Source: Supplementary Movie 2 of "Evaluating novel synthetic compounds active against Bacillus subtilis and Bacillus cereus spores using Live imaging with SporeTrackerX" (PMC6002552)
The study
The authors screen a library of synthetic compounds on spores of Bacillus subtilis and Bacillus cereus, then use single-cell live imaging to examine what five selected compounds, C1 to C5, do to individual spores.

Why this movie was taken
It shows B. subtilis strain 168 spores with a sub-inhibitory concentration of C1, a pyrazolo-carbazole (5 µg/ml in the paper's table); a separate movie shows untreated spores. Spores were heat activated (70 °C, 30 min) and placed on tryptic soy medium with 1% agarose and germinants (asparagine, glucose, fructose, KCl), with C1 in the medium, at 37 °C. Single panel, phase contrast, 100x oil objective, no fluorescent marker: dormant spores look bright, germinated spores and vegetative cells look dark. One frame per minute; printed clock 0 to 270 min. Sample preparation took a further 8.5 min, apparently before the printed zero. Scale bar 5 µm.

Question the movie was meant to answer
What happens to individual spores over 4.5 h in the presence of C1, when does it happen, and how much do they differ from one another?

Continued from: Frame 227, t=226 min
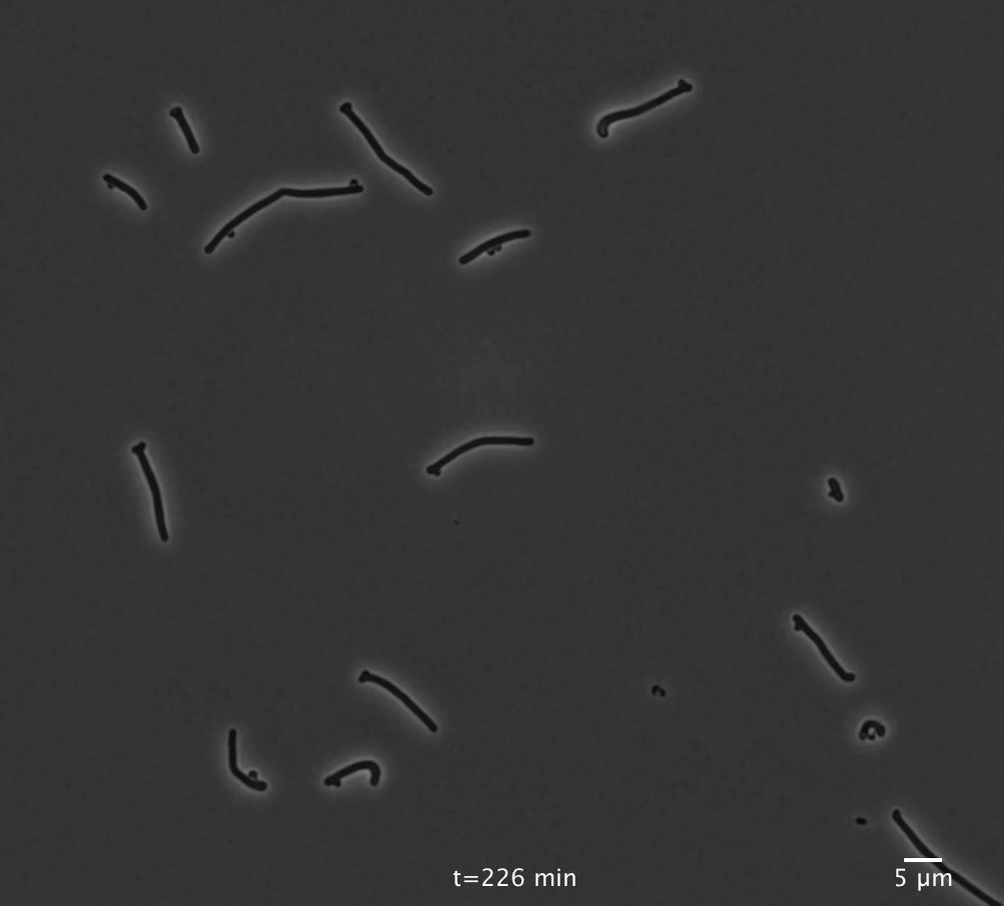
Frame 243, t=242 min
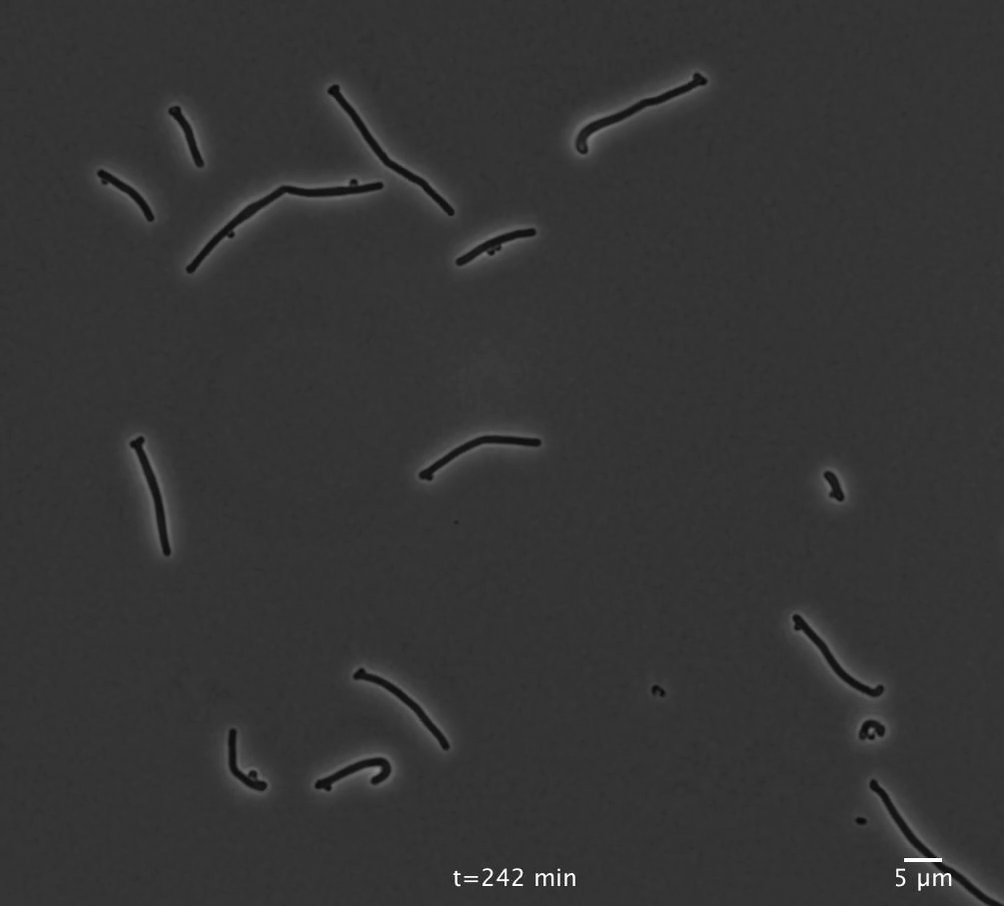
Rod growth continues with C1 present, but one chain is developing a weak spot. The longest rod goes from about 23 to 29 µm in 16 min (doubling in about 45 min), its neighbour from 16 to 23 µm, and two short upper-left rods also grow quickly. From about 235 min, the inner quarter of the longest rod's left half widens from about 0.9 to nearly 1.2 µm and pales, while the rod on either side keeps its width. The wall is probably yielding to turgor there, and the cytoplasm may be thinning. The free half of the two-knob cell is also slightly wider and paler than its attached half.

The central rod and the two-knob cell gain only about 15%, so they may be slowing without stalling outright. The longest rod's knobs stay put as both tips advance beyond them, further supporting shed coat. Its neighbour's lower half now bends near its own middle, as successive septa in a chain would predict; uneven drag on the agarose could also bend rods.

The late cell at right is now clearly elongating (about 2.5 to 3.5–4 µm), so very late outgrowth can succeed. The two stalled cells remain unchanged. No separation or lysis is visible yet.

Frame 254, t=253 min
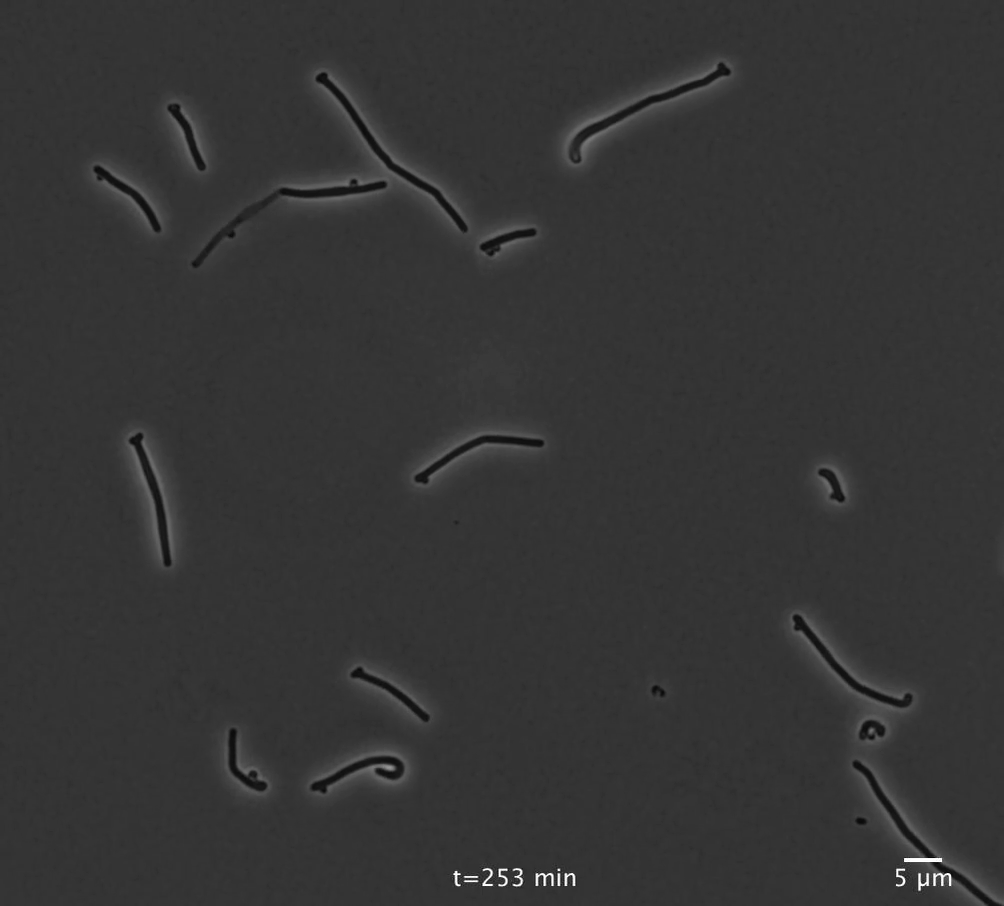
Individual cells within the chains are now lysing while their neighbours survive. Three chains fail almost together. The two-knob cell's free half thins at 244 min and is gone by 245, a loss of nearly 4 µm, and the lower-centre rod loses about 6 µm by 246, leaving only a faint speck. Between 244 and 245 the longest rod's left half, already bulging, abruptly shortens by about 12%. Its wall was stretched by turgor, so this recoil probably marks loss of turgor at the bulge. The half then pales to a ghost by about 250, as cytoplasm leaks from a wall that still holds its shape.

The loss stops sharply at the kink, and the right half stays dense. A completed septum probably isolates it, so the chain reading gains strong support and septation works with C1 present. The lower-centre survivor even regrows from about 9.5 to 11.5 µm.

A local bulge before rupture fits a wall defect. I see no comparable bulge or ghost in the untreated movie, so C1 is a likely contributor, but autolysis or prophage-induced lysis in these few cells remains possible. The near coincidence could be chance or a shared disturbance. The longest rod's intact neighbour still grows rapidly (23 to 28 µm), the central rod only slightly, and the two stalled cells not at all.

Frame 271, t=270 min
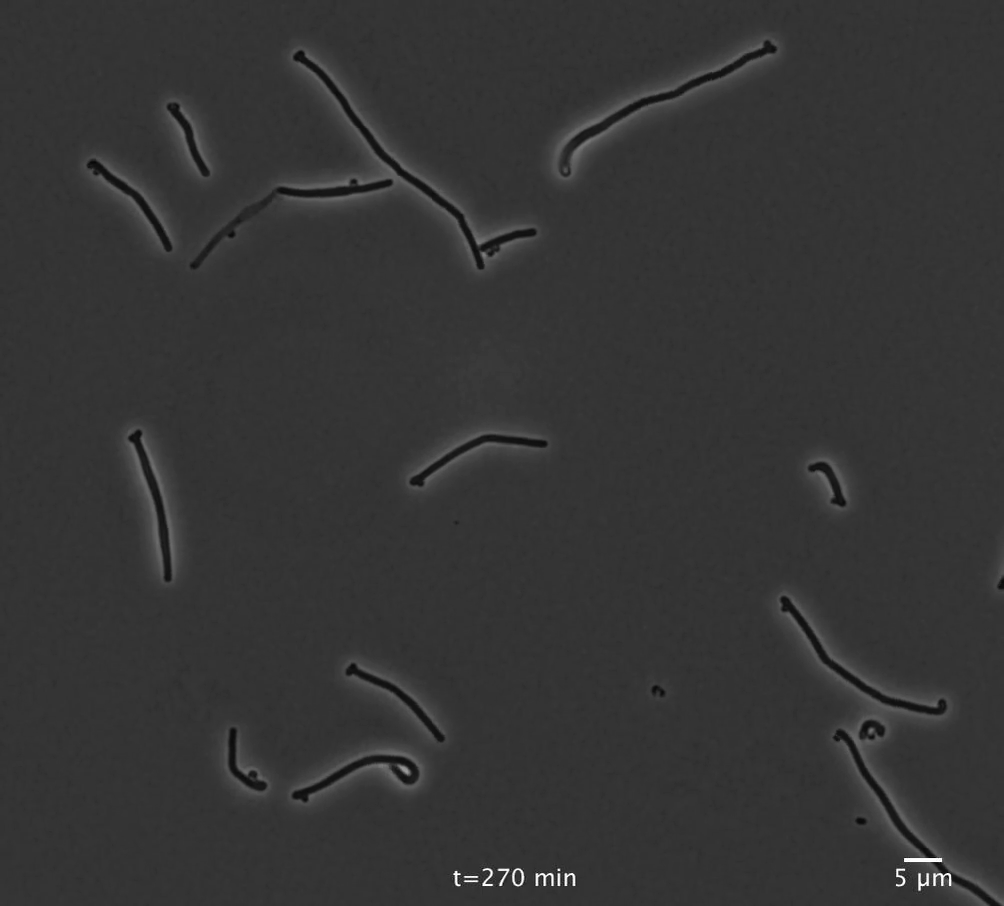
The survivors are diverging further: about half of the larger rods and chains still double in roughly 35–45 min with C1 present, while others barely grow. The longest rod's neighbour goes from about 28 to 37 µm, the top-right chain from 23 to 32, and the regrowing lower-centre survivor from 11.5 to 15. The lower-right chain bends anew near a quarter point, again suggesting septa between unseparated daughters. The chain crossing the scale bar also keeps growing but runs out of the field.

The lysed left half stays a ghost of unchanged length, and its living sister adds only about 7–10%, so that sister was isolated from the leak but has slowed. The two-knob survivor and the bent and arched cells are static. The latest cell keeps elongating. No new lysis is visible.

Over 270 min, all 15 bright spores germinated by 61 min, whereas outgrowth began anywhere from about 60 to 200 min. Variation is therefore greatest after germination, in outgrowth, growth and survival. Untreated spores in the companion movie have by now formed microcolonies of many separated cells, so C1 probably slows the population markedly, although that is one field of each.

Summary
Dormant *B. subtilis* spores keep a dry, CaDPA-filled core. Germinants trigger CaDPA release and cortex breakdown, the core hydrates and darkens, and the cell later resumes wall synthesis and escapes its coat. With C1 present, 15 of 17 spores were bright at 0 min, one was dim and one already dark. Nine of the bright ones darkened by 10 min, 14 by 21 min and the last by 61 min, each drop taking only minutes. The dim spore was dark by 2 min. After a pause of slow swelling, three cells were elongating by 78 min and most by 146 min, often opening the coat within about 2 min; one opened only at 200–202 min. All 16 cells that darkened in view began outgrowth; the already dark body never did.

Many rods then doubled in roughly 35–45 min as kinked, probably septated chains, leaving knobs of likely coat behind. Two early starters stalled. One rod lysed at 202–203 min, and parts of three longer rods at 244–250 min, one after bulging locally from about 235 min. No daughters visibly separated by 270 min.

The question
The movie answers most of the descriptive question clearly. At this dose, C1 does not prevent germination, outgrowth or rapid elongation (0, 78, 180 and 270 min). The bright spores differ in germination lag, from about 3 to 61 min, and more in outgrowth onset, from about 60 to 200 min. Their fates diverge most: by 270 min a chain reaches about 37 µm while the bent and arched cells remain stalled, and lysis leaves a remnant at 226 min and a ghost at 270 min.

The untreated movie suggests which differences belong to C1. There, 12 of 13 spores darken by about 25 min, so C1 has no clear effect on germination. Untreated cells reach 1.5 times their germinated area at about 75 min (median) against about 105 min here, and then double in roughly 24–30 min. They form microcolonies, and I saw no lysis or stalling. C1 therefore probably delays outgrowth, slows growth and contributes to stalls and lysis. Lack of separation is weaker evidence: an untreated chain also stayed joined until over 40 µm long (about 167 min), so chains here may simply lag. With one small field each, cause remains probable rather than proven.

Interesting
1. Lysis stops at a kink: half of the longest chain bulges, recoils at 245 min and becomes a ghost, while its sister stays dense but slows. Completed septa probably isolate compartments, and a local wall defect probably comes first (fairly sure of both); the cause of the defect is unknown. A membrane dye plus propidium iodide and a wall-synthesis label, with and without C1, would test this; prophage-cured and autolysin-mutant strains would separate causes.

2. Two of the three earliest starters bend around persistent knobs and then stall. Both were unusually large spores. Large untreated spores also open early and curve around knobs, yet keep growing, so attached coat alone is a poor explanation and C1 may stop their wall growth (moderately sure). A fluorescent coat protein and a wall-synthesis label, with coat mutants, would distinguish these.

3. The cell at right darkened by 10 min but opened its coat only near 201 min, whereas the last germinator (61 min) opened by about 135 min. It swelled slowly from about 146 min, so it was growing, not arrested. Ripening time seems partly independent of germination time (fairly sure for these cells, unsure generally). Hundreds of spores, treated and untreated, carrying a translation reporter could test this.

